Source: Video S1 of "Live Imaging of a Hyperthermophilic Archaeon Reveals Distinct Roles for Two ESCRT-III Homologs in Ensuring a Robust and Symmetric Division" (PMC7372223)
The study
The authors build the "Sulfoscope", a heated chamber and cap on an inverted fluorescence microscope, to film thermophilic archaea alive at about 70–80 °C. They use it to study cell division in Sulfolobus acidocaldarius and, in other movies, to test what two ESCRT-III proteins, CdvB1 and CdvB2, do in it.

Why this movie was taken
It is part of the basic description of unmutated cells. The strain is wild-type DSM639, stained with two dyes: Nile Red for membrane and SYBR Safe for DNA. Three panels show the same field: left, merge; middle, membrane (magenta); right, DNA (cyan). Methods say two-dye movies were taken every 2 min with a 60x air objective and 1.5x extra magnification; no clock is printed. Cells in such movies were often held under a soft Gelrite pad, but whether these were is not stated. The SYBR Safe dye slows growth. Scale bar 1 µm.

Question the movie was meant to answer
How do the cell outline and the DNA change over time in a living cell, and how do the two relate in timing?

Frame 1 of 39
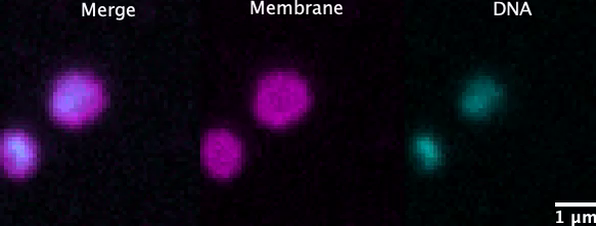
Two wild-type *Sulfolobus acidocaldarius* cells are alive in hot acid, each enclosed by a membrane built largely of membrane-spanning tetraether lipids under a protein S-layer. There is no nucleus, so the chromosome lies in the cytoplasm as a nucleoid, packed by small DNA-binding proteins. From other work, these cells replicate early, spend much of the cycle in G2 with two genome copies, then separate the copies and divide. Division relies on ESCRT-III proteins, relatives of those that cut membranes in eukaryotes: a CdvB ring forms at midcell, and once the proteasome removes CdvB, CdvB1 and CdvB2 can constrict. None of these proteins is labelled here, so the movie asks when the DNA separates relative to narrowing of the membrane.

Neither cell is visibly dividing yet. Nile Red shows the larger cell as a nearly round body about 1.3 µm across with no furrow, and SYBR Safe shows one broad, diffuse DNA mass, slightly off-centre. That cell is probably in G2, although dye intensity cannot establish its genome content. Its smaller neighbour, also unfurrowed, holds a brighter, more compact, elongated nucleoid. That could reflect tighter packing, a different cycle stage or uneven dye uptake. Two sister nucleoids lying close together would not be resolved at this scale.

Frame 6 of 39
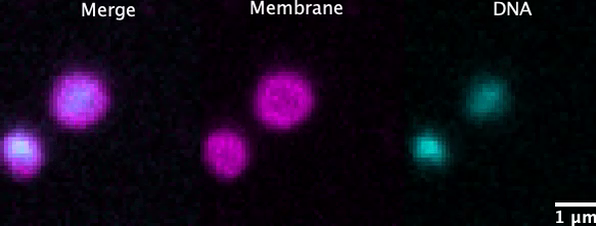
Neither cell has begun to divide over this interval of about 10 minutes. The larger cell keeps its size and round, unfurrowed membrane, and its DNA remains one broad mass. That mass now lies nearer the cell centre, but its shape and position vary from frame to frame, so this is not segregation. In later live imaging, DNA in most cells sat stably beside the membrane, then came loose and became diffuse and mobile as a cell approached division [PMC12557731]. The broad, shifting mass would fit that stage, though it does not prove it.

The smaller cell's nucleoid swings from lying along the cell's length to lying across it, then appears as a compact spot toward one end, leaving DNA-poor cytoplasm at the other. A nucleoid held at the membrane could look like this if the whole cell rolled, so movement within the cytoplasm is not established. Its SYBR Safe signal rises by nearly half, against less than a tenth in the neighbour, which could mean tighter packing, more dye entry or a focus change rather than new DNA.

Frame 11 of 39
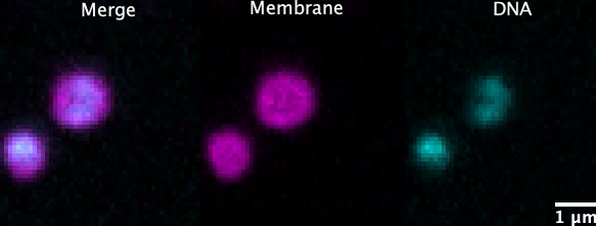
The larger cell's DNA is changing shape while its membrane stays round and unfurrowed. Through frame 9 the nucleoid is still one broad mass, no more elongated than at the start. At frame 10 it stretches into a band spanning much of the cell, and at frame 11 it becomes a curved mass around a DNA-poor notch, displaced toward the side away from its neighbour. The change is therefore only a frame or two old. If it lasts, it could be an early sign of two genome copies drawing apart before constriction; a single mobile nucleoid folding, or the cell turning to show its nucleoid from another angle, could look the same. The arms are still joined, so this is not yet segregation.

The smaller cell keeps its compact nucleoid near the same end throughout, with DNA-poor cytoplasm opposite. That stability makes continuous rolling less likely here, and would fit DNA held at the membrane, as reported for cells not preparing to divide [PMC12557731]. Its SYBR Safe signal does not keep rising, so the earlier increase gives no support for ongoing DNA synthesis.

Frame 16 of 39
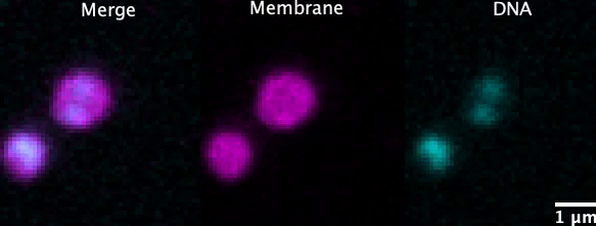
The larger cell is now separating its DNA into two masses while its membrane remains a single round, unfurrowed outline. The notch of frame 11 has become a waist: from frame 12 onward SYBR Safe stays two-lobed, and by frame 16 the lobes' centres lie about 0.6 µm apart, some two fifths of the cell's width. The lasting split makes a passing fold unlikely and favours two sister nucleoids drawing apart, as expected late in G2. Faint signal still joins them, either DNA yet to be parted or blur between close bodies.

The DNA is loosening rather than tightening as it parts: its total SYBR Safe signal falls by about a quarter while the neighbour's changes little, and the axis between the lobes tilts back and forth. This fits the mobile, diffuse phase reported before compaction, when simulations suggest entropy can partly unmix two chromosomes [PMC12557731]. That would be partial separation, not finished segregation. *Sulfolobus* has no known spindle; the ParA-like protein SegA and its partner SegB help compact and part the DNA in other work, but neither is visible here, nor is any division ring.

The smaller cell's nucleoid remains a single off-centre mass, stretching obliquely in the last two frames without splitting.

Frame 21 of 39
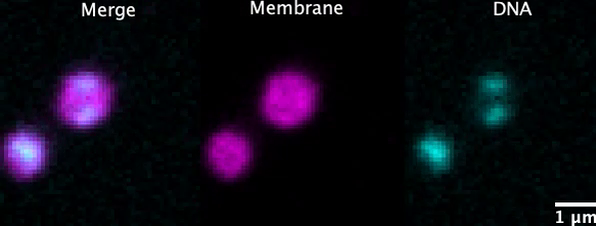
The larger cell is finishing the separation of its two DNA masses and probably packing them more tightly, before its outline shows any furrow. From frame 16 to frame 21 the SYBR Safe lobes brighten by nearly half and become better defined, while the gap between them darkens. Their centres move only slightly farther apart, to about 0.64 µm. Nuclei across the field brighten by some 15% and the neighbour by more, so part of the rise is shared, but the clearer gap is not. A fine DNA link would be invisible here. In later work this compaction into two masses depends partly on SegA and SegB, and happens only once a complete ESCRT-III ring has formed [PMC12557731], so an unseen ring is probably already in place.

Two lobes have persisted since frame 12, about 18 minutes, inside a still-round outline, so segregation precedes any visible furrow here. The membrane is not quite unchanged, though: the outline becomes about 7% narrower and Nile Red grows relatively brighter over the cell's middle, which the neighbour does not share. The cell may be lengthening toward the viewer or starting to constrict out of view.

The smaller cell keeps one compact, oblique nucleoid and shows no segregation.

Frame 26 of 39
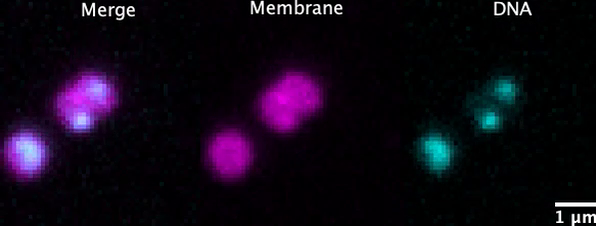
The larger cell has started to divide: its membrane is furrowing between the two separated nucleoids. Nile Red shows a round outline through frame 23, slight elongation at frame 24, then a clear indentation at frame 25 that deepens by frame 26, with a DNA mass on either side. The first visible furrow comes about 26 minutes after the DNA became two-lobed, but only about 8 minutes after the two masses looked compact and well separated (frame 21). In later work compaction into two nucleoids came on average 5.5 minutes before constriction [PMC12557731], so the earlier lobes probably belong to a looser, preparatory stage.

The round-to-notched change takes only a few minutes, which would fit an already assembled ESCRT-III ring being released to constrict once CdvB is degraded, though no ring protein is labelled. Part of the abruptness may be the cell turning: Nile Red was already concentrating over the cell's middle before the notch appeared, and the nucleoid axis now swings by about 30 degrees to cross the furrow. The deeper notch on one side could likewise be tilt, although uneven constriction is possible. The masses move farther apart, to about 0.74 µm, and the lower one becomes smaller and brighter, suggesting further compaction.

The smaller cell keeps one nucleoid and no furrow.

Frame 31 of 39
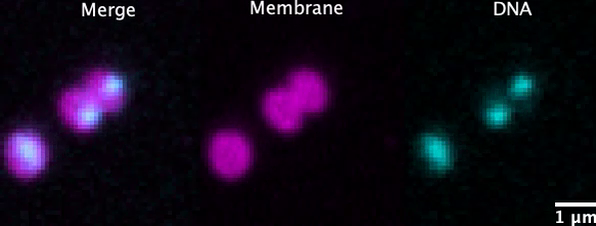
The larger cell keeps constricting until about frame 29, then pauses, and has not separated. Its membrane now pinches in on both sides, making two rounded, similar-sized daughters joined at a still broad waist. The waist narrows from about 1.13 to 0.96 µm by frame 29 while the pair lengthens, then holds through frame 31. That is near 0.03 µm per minute, against 0.11 in control cells of a later study [PMC10017037]; blur between touching daughters hides the true neck, and SYBR Safe may slow the cell, so a closing CdvB1/CdvB2 ring could be smaller than it looks. The furrow on the shallower side is clear from frame 28, which favours a tilted view over lasting one-sided constriction.

The nucleoids move apart as the daughters round up, from about 0.74 to 0.84–0.9 µm, with no distinct DNA bridge. They were already separate before the furrow, so constriction did not create the split, but it may help carry them apart, or turning may reveal more of their true spacing. The upper nucleoid becomes smaller and brighter, catching up with its sister. Both lie off-centre, and at frame 31 the DNA slightly overhangs the membrane, probably because the cell moved between dye exposures.

The smaller cell still shows one nucleoid and no furrow.

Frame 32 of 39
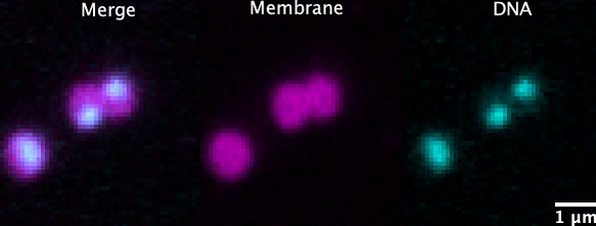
The dividing cell is constricted but does not narrow further over this 2-minute interval, and its daughters have not visibly separated. The joined daughters mainly shift and turn together. Nile Red still shows two rounded bodies meeting at a furrow indented on both sides, with the pair no longer than before. Their joint axis swings by roughly 20 degrees, so the slightly clearer notch could come from a better viewing angle rather than further ring closure.

The membrane outline moves about a quarter of a micrometre while the DNA barely moves, and both nucleoids now lie within their daughters. This supports frame 31's overhang being movement between dye exposures rather than DNA leaving the cell. The nucleoids keep their spacing and compactness, so the DNA is not being pulled farther apart. They sit toward opposite flanks of the pair rather than on its long axis. In later work most cells end up with DNA attached to the membrane at opposite poles of the doublet, at variable times [PMC12557731]; here that arrangement is not visible, at least in projection.

The smaller cell keeps one nucleoid and no furrow.

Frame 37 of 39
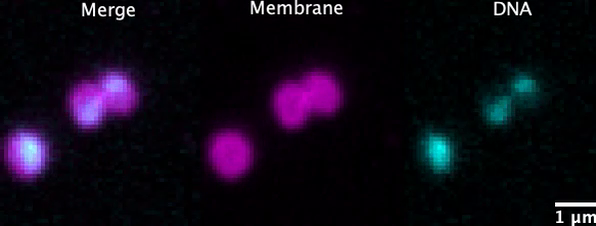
The daughters are still pressed together, and their DNA signal is flickering rather than clearly loosening. Both nucleoids dim at frame 35, but the undivided neighbour dims with them, so that dip is shared and says little about the DNA. At frame 36 the upper nucleoid largely recovers while the lower stays dimmer, broader and oblique. At frame 37 both daughters' nucleoids dim sharply while the neighbour stays bright, so bleaching or dye loss across the field cannot explain that. Nile Red in the daughters holds steady, so a nucleoid shifting in depth, tilt between the two exposures, or a brief relaxation of packing are all possible. If it lasts, it would reverse the compaction seen before furrowing. Nucleoid spacing falls only slightly.

Nile Red keeps the same two-lobed outline, with little further narrowing over these 10 minutes. A brighter patch lies across the junction at frame 37, but similar patches have come and gone there since the furrow opened. Two membranes lying face to face could look like this, and so could overlap of tilted daughters, so the patch gives no evidence on whether ESCRT-III-mediated scission is complete.

The smaller cell keeps one nucleoid and no furrow.

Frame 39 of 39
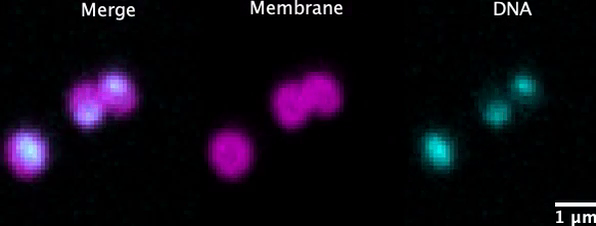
The movie ends, at 76 minutes, with the daughters still touching and their nucleoids compact, so the dimming at frame 37 was brief. Both nucleoids brighten and tighten at frame 38. At frame 39 the upper stays compact, while the lower dims again but is rounder than at frame 37. Such rapid reversals fit shifts in depth or tilt, or small changes in nucleoid shape, better than steady decompaction.

Scission remains unresolved: the daughters could be separate but adhering, or still joined by a neck hidden by blur. In a later study about 85% of control daughters parted within 20 minutes of full constriction [PMC10017037]. Here the outline has been steady for about 20 minutes without parting, which could mean slowed abscission in a stained cell or simple adhesion; daughters sometimes stay attached at one pole after division [PMC8383144].

What stands is the order: the DNA became two-lobed at frame 12 and compact and well separated by frame 21, and the outline furrowed at frame 25, about 26 and 8 minutes later. The nucleoids stayed apart through the following 28 minutes. The neighbour never divides, keeping one nucleoid and no furrow.

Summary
Wild-type *Sulfolobus* divides without a nucleus or known spindle. From other work, its ESCRT-III proteins constrict the membrane after CdvB is degraded; none is labelled here. Times use 2 min per frame, which the printed clock of a wider movie of this field (Video S2) confirms.

The larger cell began round, with one diffuse, shifting nucleoid, probably in G2. Its DNA stretched and became notched at about 18–20 min (frames 10–11) and stayed two-lobed from 22 min (frame 12), dimming as it parted. By 40 min (frame 21) the masses were brighter, compact and clearly separated inside a still-round outline.

A furrow appeared in the outline at about 48 min (frame 25). The waist narrowed until about 56 min (frame 29), leaving two similar-sized daughters with one nucleoid each, while nucleoid spacing grew from about 0.65 to 0.85 µm. The outline then changed little. At 76 min (frame 39) the daughters still touched, so scission was not established. Late swings in nucleoid brightness reversed and give no evidence of lasting decompaction.

The smaller neighbour kept one nucleoid and never furrowed.

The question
The movie answers the order clearly for one cell: the DNA separates first and the outline changes later. The DNA goes from one mass (frame 1) to two loose lobes (frame 12), then two compact masses (frame 21), within a round outline. The furrow follows at frame 25, about 26 minutes after the lobes and about 8 after compaction looked complete. Later work describes the same sequence, a diffuse mobile phase then compaction on average 5.5 minutes before constriction [PMC12557731]. Other cells marked in Video S2 also show two DNA masses before their outlines furrow. The masses move about a third farther apart during furrowing, so constriction may help spread them although it does not make the split.

The answer is partial for exact timing and completion. Before frame 25 the outline had narrowed slightly and Nile Red had concentrated over the cell's middle, so constriction could have begun out of view. Blur could hide a fine DNA link or the true neck width. Scission is not resolved, and SYBR Safe slows growth.

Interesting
1. The sister nucleoids became better defined and nearly half again brighter before furrowing (frames 16–21), only part of it shared across the field. This could be active compaction that clears midcell. I am moderately confident. Filming cells with and without SegA and SegB, with the division ring labelled, would test it; later work reports that compaction needs both a complete ring and, in part, these proteins [PMC12557731].

2. The daughters' nucleoids sat on opposite flanks of the pair rather than along its long axis (frames 32 and 39). In later work they usually attach to the membrane at opposite poles [PMC12557731]. Here they may be free, attached off-axis, or shown askew by tilt. Tracking labelled loci and the membrane in three dimensions would tell.

3. The waist narrowed for about 10 minutes, then barely changed for 20 (frames 29–39). Constriction may stall, or scission may be finished with the daughters adhering. A neighbouring doublet in Video S2 also stayed together, for more than 40 minutes, so attachment may be common in this preparation. I have low confidence in any cause. Testing whether a fluorescent protein bleached in one daughter recovers from the other, in less heavily stained cells, would distinguish them.

